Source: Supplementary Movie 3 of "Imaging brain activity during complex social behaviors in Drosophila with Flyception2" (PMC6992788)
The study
The authors build a system that follows the head of a freely walking adult Drosophila with moving mirrors, so that brain activity can be imaged during social behaviour.

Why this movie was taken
It tests the head tracking, without brain fluorescence. A male with a surgically made imaging window is in an arena (44 x 40 mm) with a female. On his head is a coverslip (400 x 600 µm) with three 30 µm retroreflective beads, which look like bright spots under infrared light; their centroid gives the head centre. Left: arena view, recorded at 50 Hz. Middle: flies' positions in real-world coordinates, black outline is the arena edge. Right: fly view, recorded at 1,000 Hz, apparently rotated so the male always faces the bottom. Blue dot, male; red dot, female (colours as in the paper's other movies). The short lines at the blue dot are not explained in the text available. Genotype, playback speed and elapsed time are not given; no scale bar or clock is evident.

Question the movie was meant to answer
How well can the male's head be tracked while he moves freely with another fly, and how do the two flies move relative to each other?

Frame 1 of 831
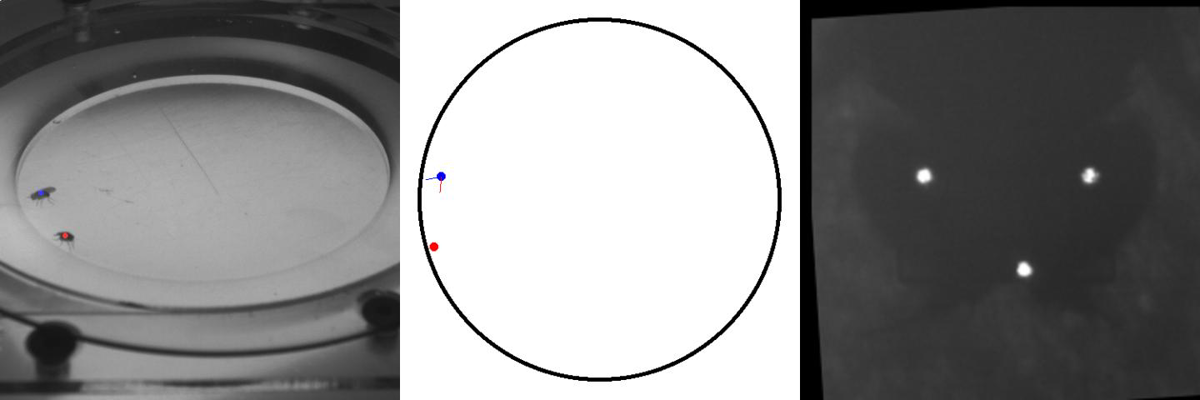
The system is a pair of walking adult *Drosophila*, a male and a female, whose nervous systems steer each animal partly in response to the other. In courtship, as other work shows, a male follows a female using vision to hold her bearing and distance, and chemoreceptors, including taste receptors on his forelegs, to identify her at contact; P1 neurons in his brain help set the persistent courtship state. His head shifts with every stride and turn and can also move on the neck, so imaging his brain requires following the head itself. Here the male carries a window over the brain and three retroreflective beads that mark his head; the test is whether they stay locked while he interacts with her.

At the start, both flies are near the wall, about 8 mm apart if the plotted circle is roughly 40 mm across, or some three body lengths. The male is therefore not touching her. *Drosophila* often stay near arena edges, so their proximity could reflect shared wall preference as much as social attraction. All three beads are compact and resolved against his dark head, so the head is in view and trackable. One frame cannot show whether either fly is walking, or whether he is courting.

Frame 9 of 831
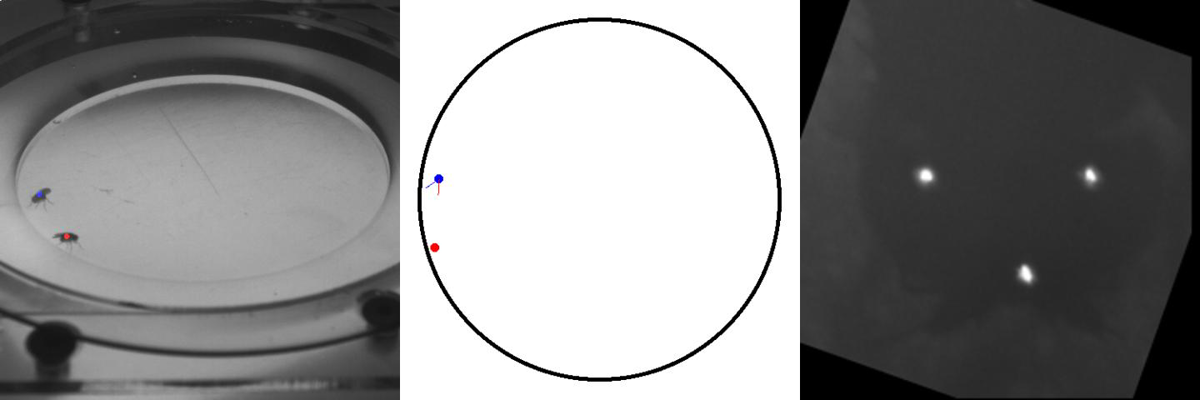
The male is turning almost on the spot, and the turn brings the female closer to the front of his visual field. His body axis swings by roughly 20°, mostly in the second half of the interval, while his body centre shifts by only about 0.3 mm. The compensating rotation of the fly view agrees. If the longer line at his dot is his heading, the female moves from about 70° to about 50° off his front, still some 8 mm away and herself barely displaced.

A walking fly turns by stepping unequally with its left and right legs, driven by descending neurons. In courting males, other work shows that LC10a visual neurons help steer toward a female. That could be operating here, but he was facing the wall, so wall avoidance would produce the same turn. His beads stay in view, though stretched and softer late in the turn. The edges of the camera frame shift relative to the beads by about 65 µm at that point, which suggests that his head briefly ran ahead of the mirrors before they caught up. No approach or wing song is evident.

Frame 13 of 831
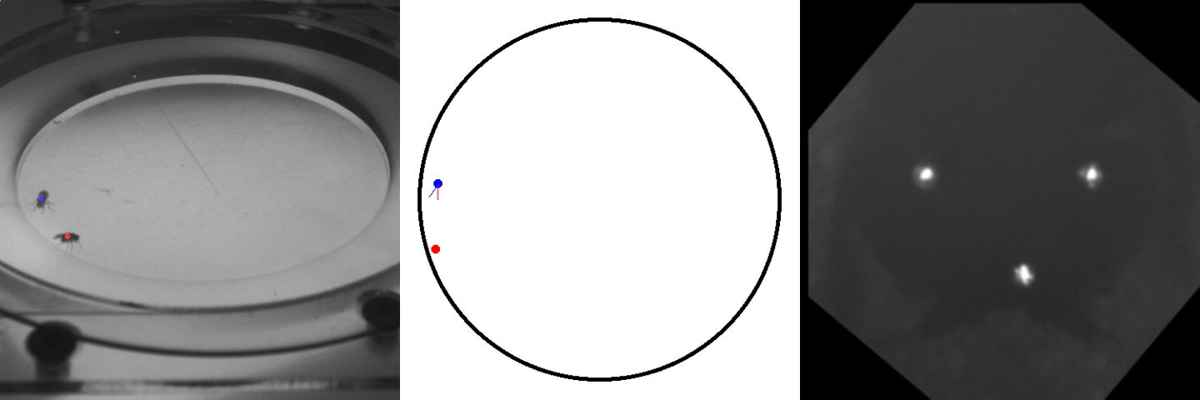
The male continues the same turn and then brakes it. He rotates about another 20°, mostly early in the interval, with almost no rotation at the end, so the turn looks like a discrete body saccade rather than continuous circling. If the longer line is his heading, the female now lies about 30° off his front. His body centre also moves a little over 0.5 mm toward her. A pure pivot would leave it nearly in place, so forward stepping contributes. The female shifts only slightly, leaving them a little over 7 mm apart; his rotation, not her movement, explains most of the change in bearing.

Ending a turn requires the left and right leg steps to become balanced again, probably as the descending turn command falls. Visual tracking of her remains possible, but she lies along the wall, so turning parallel to it would also bring her forward. The beads keep their spacing through the turn, so head tracking holds. No courtship act is evident.

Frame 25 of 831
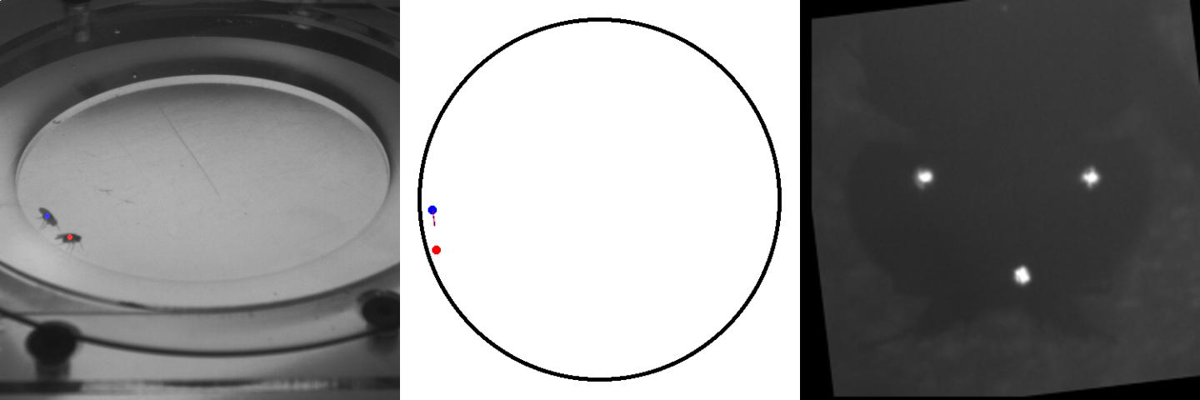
The male now walks toward the female from behind, then finishes with a second quick turn that puts her straight ahead. His body advances about 3 mm while she stays put with her head pointing away from him, so his walking alone closes the gap from just over 7 mm to about 4.5 mm. His heading drifts only slightly during most of the walk, then swings by more than 20° at the end. The two lines at his dot now nearly overlap; the other has kept pointing at her, so it probably marks her direction.

Walking with intermittent corrections fits visually guided approach. In other work, P9 descending neurons drive forward walking with turning and contribute to courtship pursuit; they may be acting here. As he closes in, her image on his retina should enlarge, strengthening the visual target. Wall-following is not excluded, because her direction and the wall's are still almost parallel. A foreleg already reaches toward her rear, but no touch is resolved. The beads keep their spacing through the turn, so the head stays tracked.

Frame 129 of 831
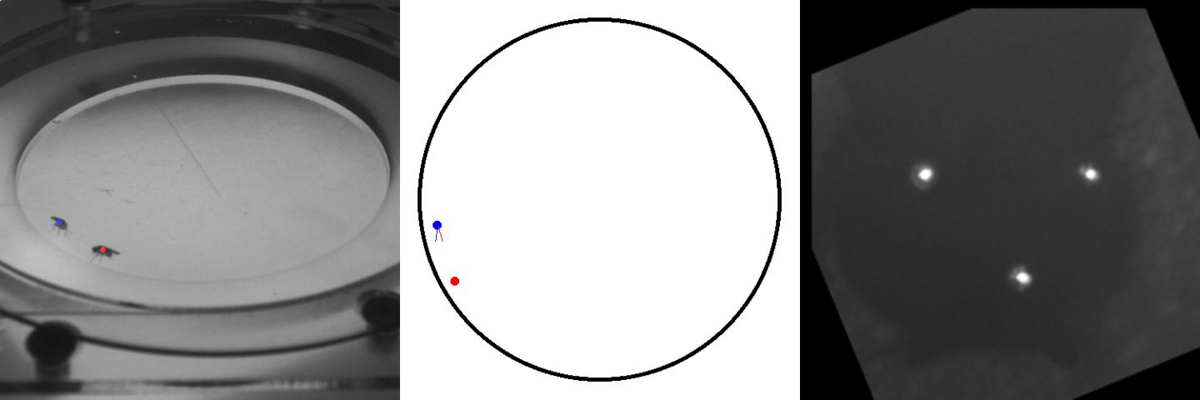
The male completes his approach from behind, and his contact with the female is followed at once by her escape jump. Early on, he turns more than 20° and presses his head and forelegs against her wings and the rear of her body, with their centres about 3 mm apart. Immediately afterwards she leaps, both wings spread and blurred, and within about four frames lands some 4 mm farther along the wall with her wings soon folded. The gap opens to about 6.5 mm. She then stands and later pivots in place.

In other work, females facing a courting male flick their wings, decamp or jump (PMC8084941), and courting males tap mainly on the posterior half of the female (PMC13042310). The timing makes touch the likely trigger, through mechanosensory neurons of her body, legs or wings, though his looming shape could contribute. Whether his forelegs tapped is hidden where the bodies overlap.

He does not chase her. His heading drifts slowly back toward her, leaving her about 25° off his front, so he is probably standing with small postural adjustments. That argues against tight, continuous pursuit, though it does not exclude arousal, and he shows no wing extension. Stopping also weakens simple wall-following. All three beads remain resolved through the contact; their later lopsided glow probably reflects slight head tilt or defocus.

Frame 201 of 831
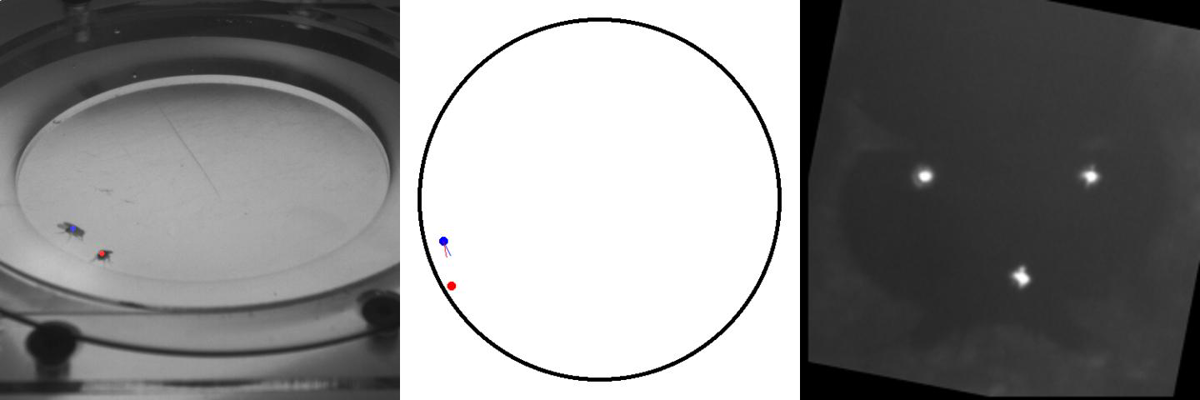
The male stands nearly still for most of this interval, then abruptly resumes his approach after the female pivots. She creeps only slightly at first, then swings her body axis while he is still in place. Only after that does he advance about 2 mm, closing the gap from about 6.6 to 5 mm, and turn roughly 30°.

That order suggests her movement may have triggered his. In other work, LC10a neurons respond to small moving objects and arousal strengthens their effect on steering, so a pivoting female could restart pursuit in a paused male. One instance cannot exclude a spontaneous bout. The turn carries his heading past her, from about 20° off on one side to about 15° off on the other, so steering is not yet precise. It also points him slightly inward from the wall, further weakening simple wall-following.

No wing extension is evident. The beads keep their spacing through the restart, so the head stays tracked.

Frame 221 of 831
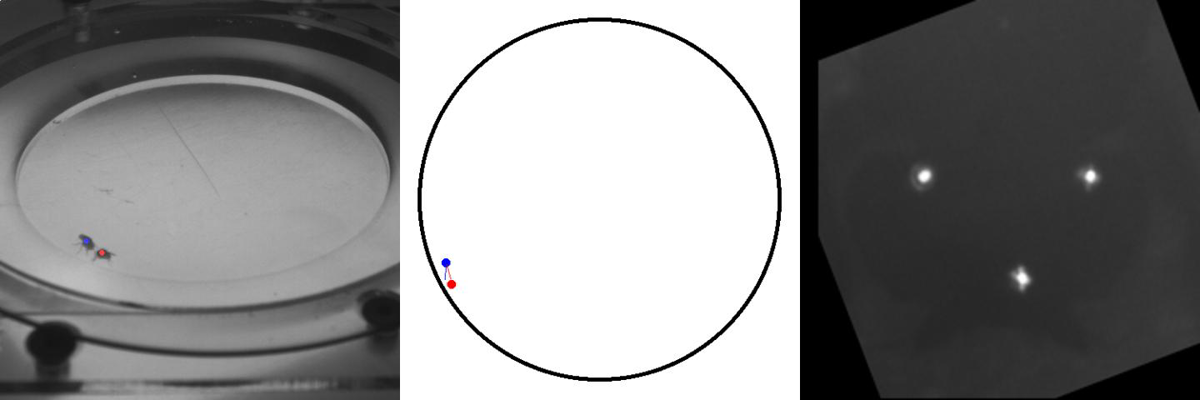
The male closes on the female in two steps, walk then turn, and reaches the tightest spacing since her jump. His body first advances about 1.5 mm, and his heading drifts until she lies roughly 30° off his front. He then stands almost motionless with his forelegs reaching toward her front end, so a foreleg tap is likely, though the touch itself is too fine to confirm. He next turns nearly 40° and steps forward, sweeping his heading through her direction to about 15–20° past her. The body centres end about 2.5 mm apart, with his head almost against her.

This turn helps separate the explanations: it aims him toward the wall, so wall avoidance predicts the opposite direction, whereas correcting toward the female predicts the direction seen. A visual steering signal, perhaps through LC10a, could drive it, with the overshoot suggesting coarse, saccade-like correction. She holds still until his turn begins and only then starts to pivot, so a movement of hers was probably not required.

Tapping would give his foreleg taste receptors access to her cuticular pheromones. No wing extension is evident. The beads keep their spacing through the fast turn.

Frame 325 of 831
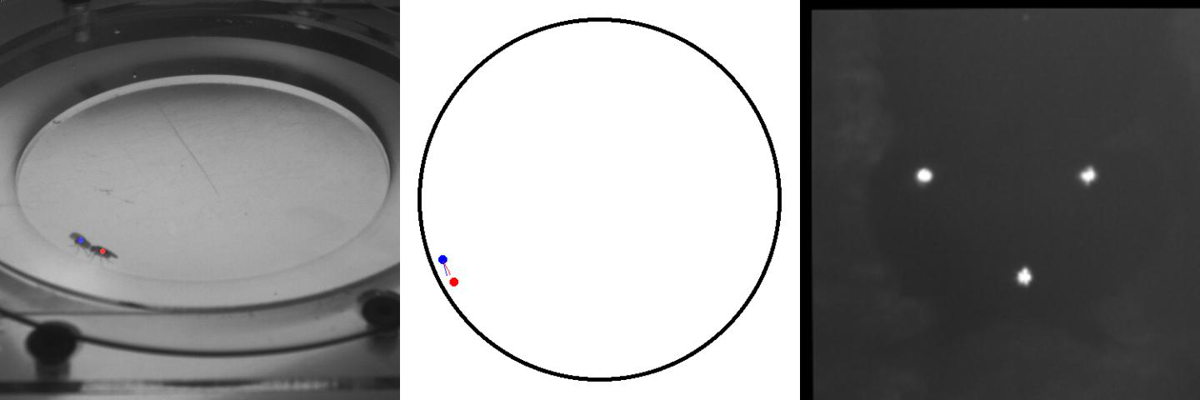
The male is now courting: he extends one wing, apparently the left, on the side away from the wall, while standing head to head with the female. She first finishes a pivot that brings her head toward his. He corrects his overshoot, turning about 20° until his heading and her direction nearly coincide, with body centres 2–3 mm apart. A brief flick of both wings comes first. The left wing then swings far out through the middle of the interval and folds back while he remains in front of her.

Single-wing extension is the posture of courtship song, whereas threat displays usually raise both wings. Singing at her head fits other work in which males orient and display mainly near the anterior half of a stationary female, using her eyes as a landmark (PMC13042310). Other work also describes low-angle two-wing waggling that often precedes song (PMC12407689); the opening flick may be related but is too brief to classify. P1 activity promotes song, and pIP10 descending neurons are active whenever a male sings (PMC11452343), so that pathway is probably active here. Vibration and sound are not resolved. The display makes his earlier approaches more likely to have been courtship.

The beads keep their spacing during the extension, so his head stays tracked. No mounting attempt is evident.

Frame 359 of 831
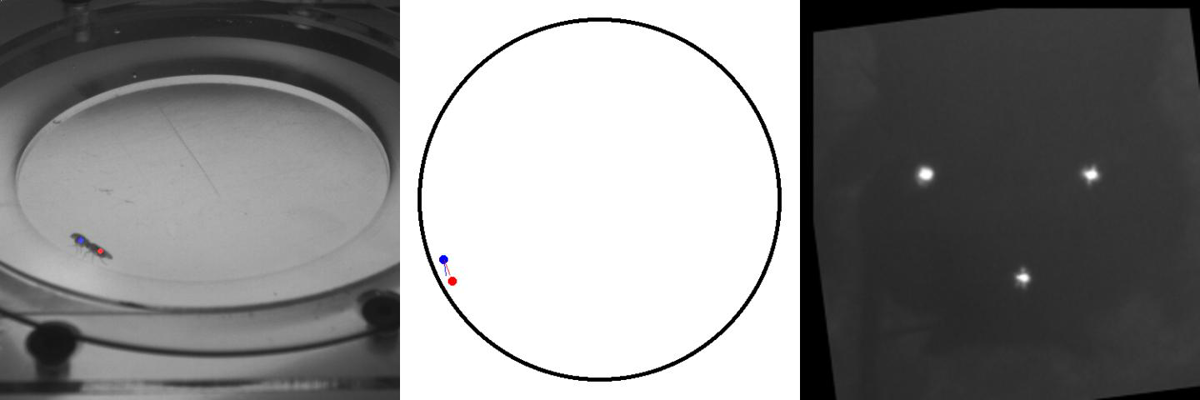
The male holds his station head to head with the female, with almost no walking, then makes a small turn of about 7° at the very end. His body barely shifts and she creeps slightly toward him, so the gap between body centres tightens only marginally, to about 2.6 mm. Their silhouettes merge at the heads, so contact is likely. Foreleg tapping would fit, but none is resolved. Genital licking would not fit, because her abdomen points away from him.

The wing extension seen earlier does not recur. In other work, courtship song comes in bouts that depend on the female's distance and movement, while P1 activity and the persistent state it helps trigger can outlast each bout. His staying close and aligned to her suggests that arousal persists while the song command is probably low. Her near-stillness would also give him little reason to chase.

The beads keep their spacing through the turn. The front one dims slightly, perhaps from head tilt, but head tracking holds.

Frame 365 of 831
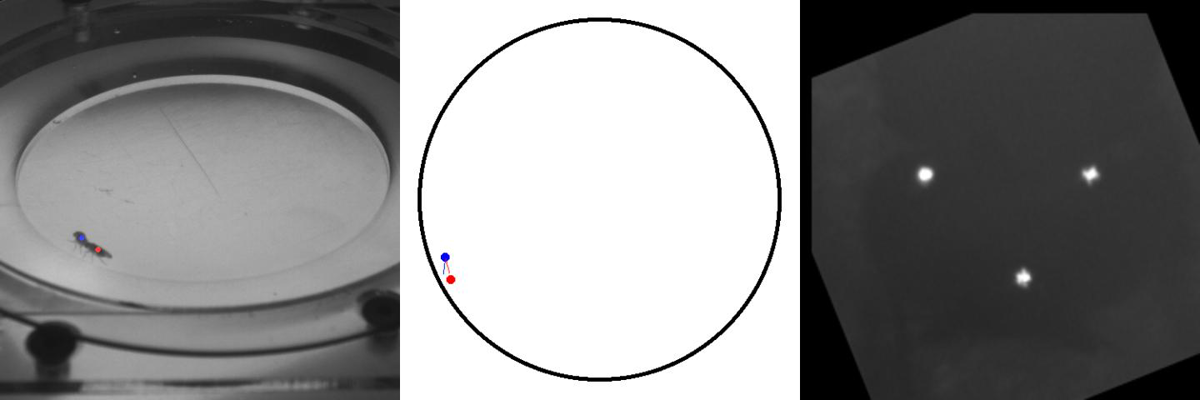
The male keeps his place head to head with the female but continues the small turn he had just begun, rotating about 15° more and then braking. The turn starts slowly and has one fast step near the end. His heading now points slightly more toward the wall, and she goes from roughly 10° to 20° off his front. With the gap still about 2.5 mm and his body centre moving only a fraction of a millimetre, this is a pivot rather than pursuit or departure. It neither centres her nor avoids the wall, so he may be repositioning around her head, where the bodies touch or overlap. No tap or renewed wing extension is resolved.

His head probably also tilts. The coverslip briefly mirrors the infrared light, as it would when angled squarely to it, while the front bead dims and then recovers. Neck motor neurons or a postural shift by the legs could cause this. The beads keep their spacing, so tracking survives the disturbance.

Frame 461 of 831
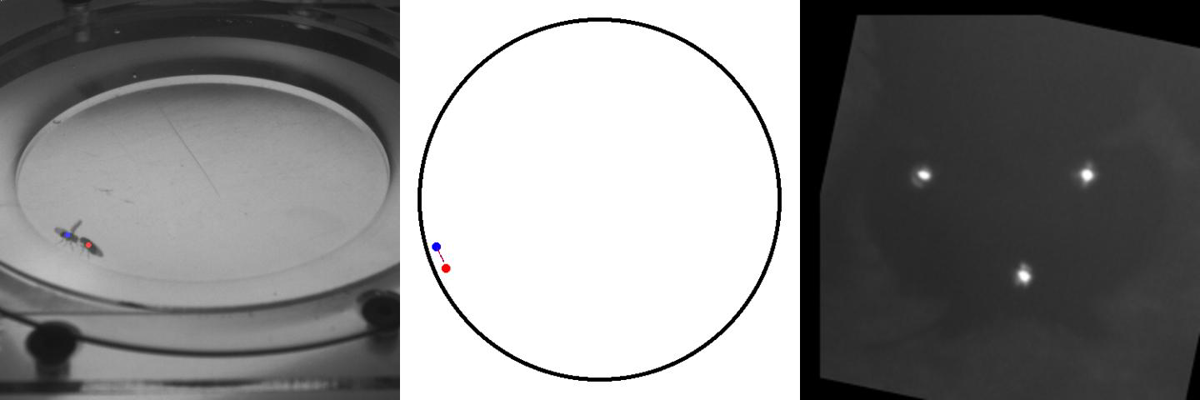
The male resumes courtship display: after a pause he swings back to face the female and extends one wing again, apparently the left, on the side away from the wall. He first turns another 20° or so toward the wall and holds with his head against hers, while she creeps about 1 mm toward him. Both wings then part briefly, and the left one goes on out as he reverses, turning more than 50° and stepping sideways in front of her with body centres 2–3 mm apart, until she lies straight ahead.

She was on his left before this turn, so the wing he chose is the one nearer her, the choice usually described for singing males. Her approach may have renewed the visual drive for steering and song; P1 arousal outlasting the gap would keep him ready to respond. Sound and tapping are unresolved.

During the head-to-head pause the front bead vanishes more than once while the others stay bright and the coverslip shows no glint, so something probably passes over it, such as her antenna or a leg. It dims again as he starts to turn, this time with a coverslip glint, which favours head tilt. Two beads stay visible throughout and the head is not lost.

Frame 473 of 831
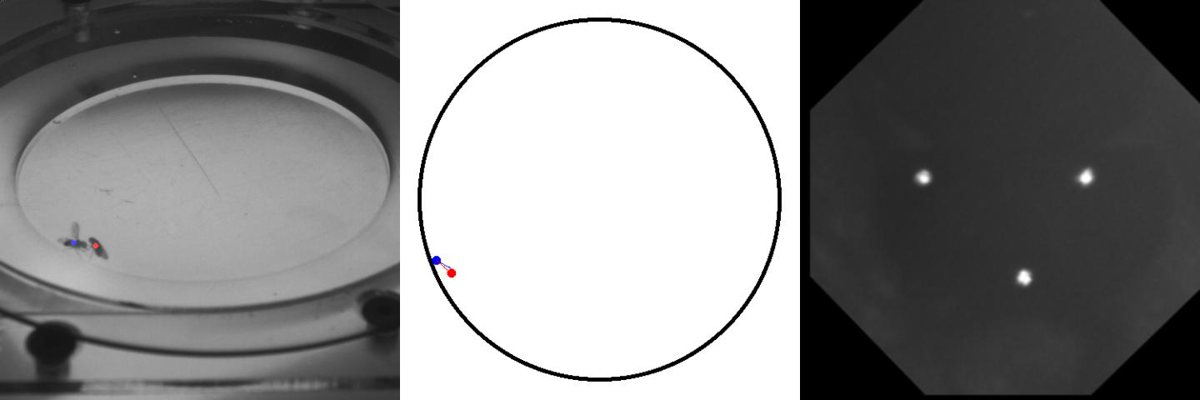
The male keeps the same wing extended while he circles the female, so steering and the song posture are running together. He turns about 35° away from the wall, fastest at first and then tapering off, while stepping forward and sideways about 1.5 mm along it. She shifts less than 1 mm. Her bearing swings by nearly 30°, so most of his turn serves to keep facing her, and the gap tightens slightly to just over 2 mm.

His heading runs past her by roughly 10°, leaving her slightly on the side opposite the extended wing, yet he does not switch wings. An ongoing song command, perhaps through pIP10, may hold the chosen wing out despite so small a change in bearing. Leg motor circuits would adjust his position in parallel, probably under visual control. Whether the wing vibrates is unresolved, and no mounting is visible.

The beads stay bright and evenly spaced, so walking, turning and wing extension together do not break head tracking.

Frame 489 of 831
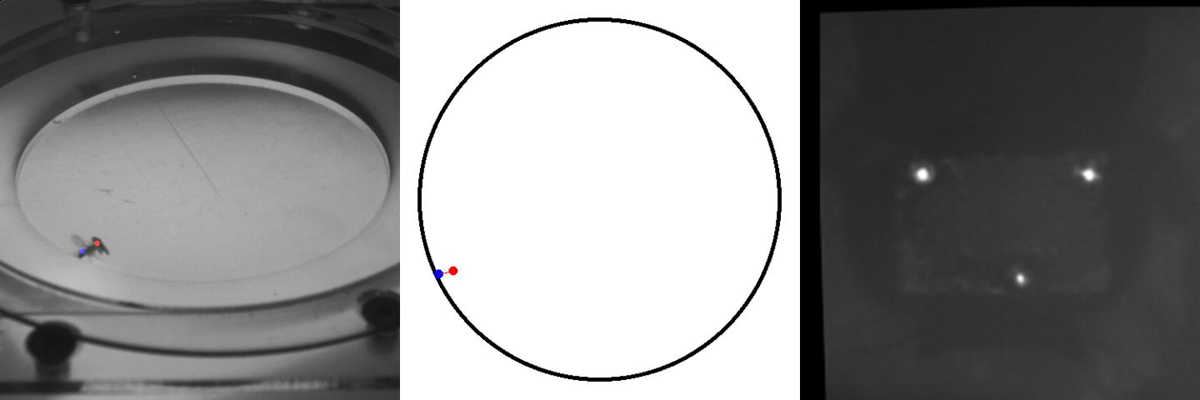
The male keeps circling the female, moving from her head along her wall-facing flank, and closes to about 1.7 mm between body centres. His turn comes before his steps: he snaps about 20° farther from the wall with little displacement, aiming still farther past her, and briefly holds. He then steps more than 1 mm sideways along the wall while turning another 20° or so, which brings her back almost straight ahead. She hardly moves, so his legs produce most of the change.

His turning and side-stepping are therefore partly separable, probably through different descending commands, with vision closing the loop. His left wing stays extended throughout, so song posture continues as he travels. This route leads from her head toward her abdomen, where licking and copulation attempts follow in other work, but neither is resolved.

At the end the front bead dims and the coverslip outline brightens, favouring head tilt over a passing leg in this instance. Bead spacing is nearly unchanged, so tracking holds.

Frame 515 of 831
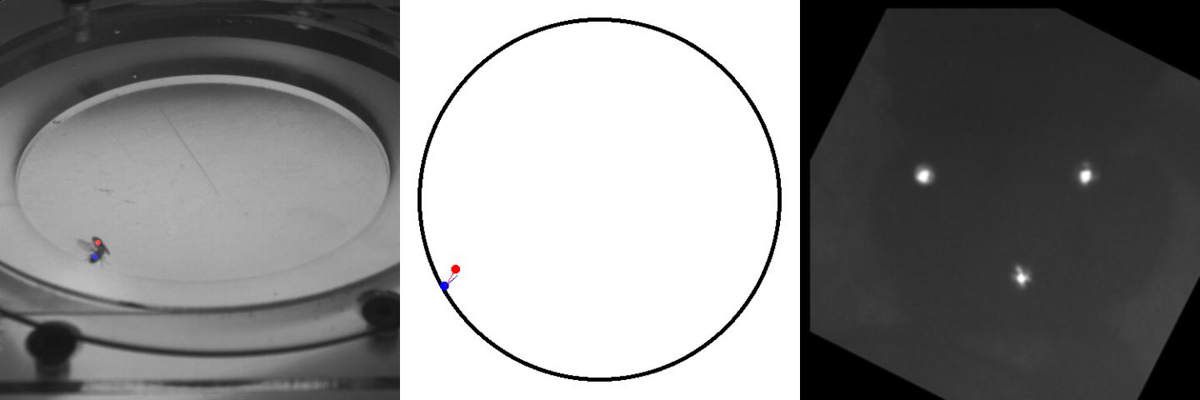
The male keeps orbiting the female but now turns in fits, so his sidestep and the turn that re-aims him fall out of step. He first sidesteps about 1 mm along the wall while turning roughly 12° to keep her in front. His feet then nearly stop and his heading drifts back about 10°, leaving her about 20° to his left. A quick turn of at least 15° at the end recovers part of that error. She barely moves, and the gap reopens slightly to just over 2 mm.

A target drifting off-centre before a fast correction toward it fits visual steering, perhaps through LC10a, with error building up until it triggers a turn. Just before this turn both plotted positions jump and return, probably a localisation error as the bodies overlap rather than a lunge. A wing still projects, but song and contact remain unresolved.

The front bead recovers as the coverslip glint fades, supporting a transient head tilt, and bead spacing stays nearly constant.

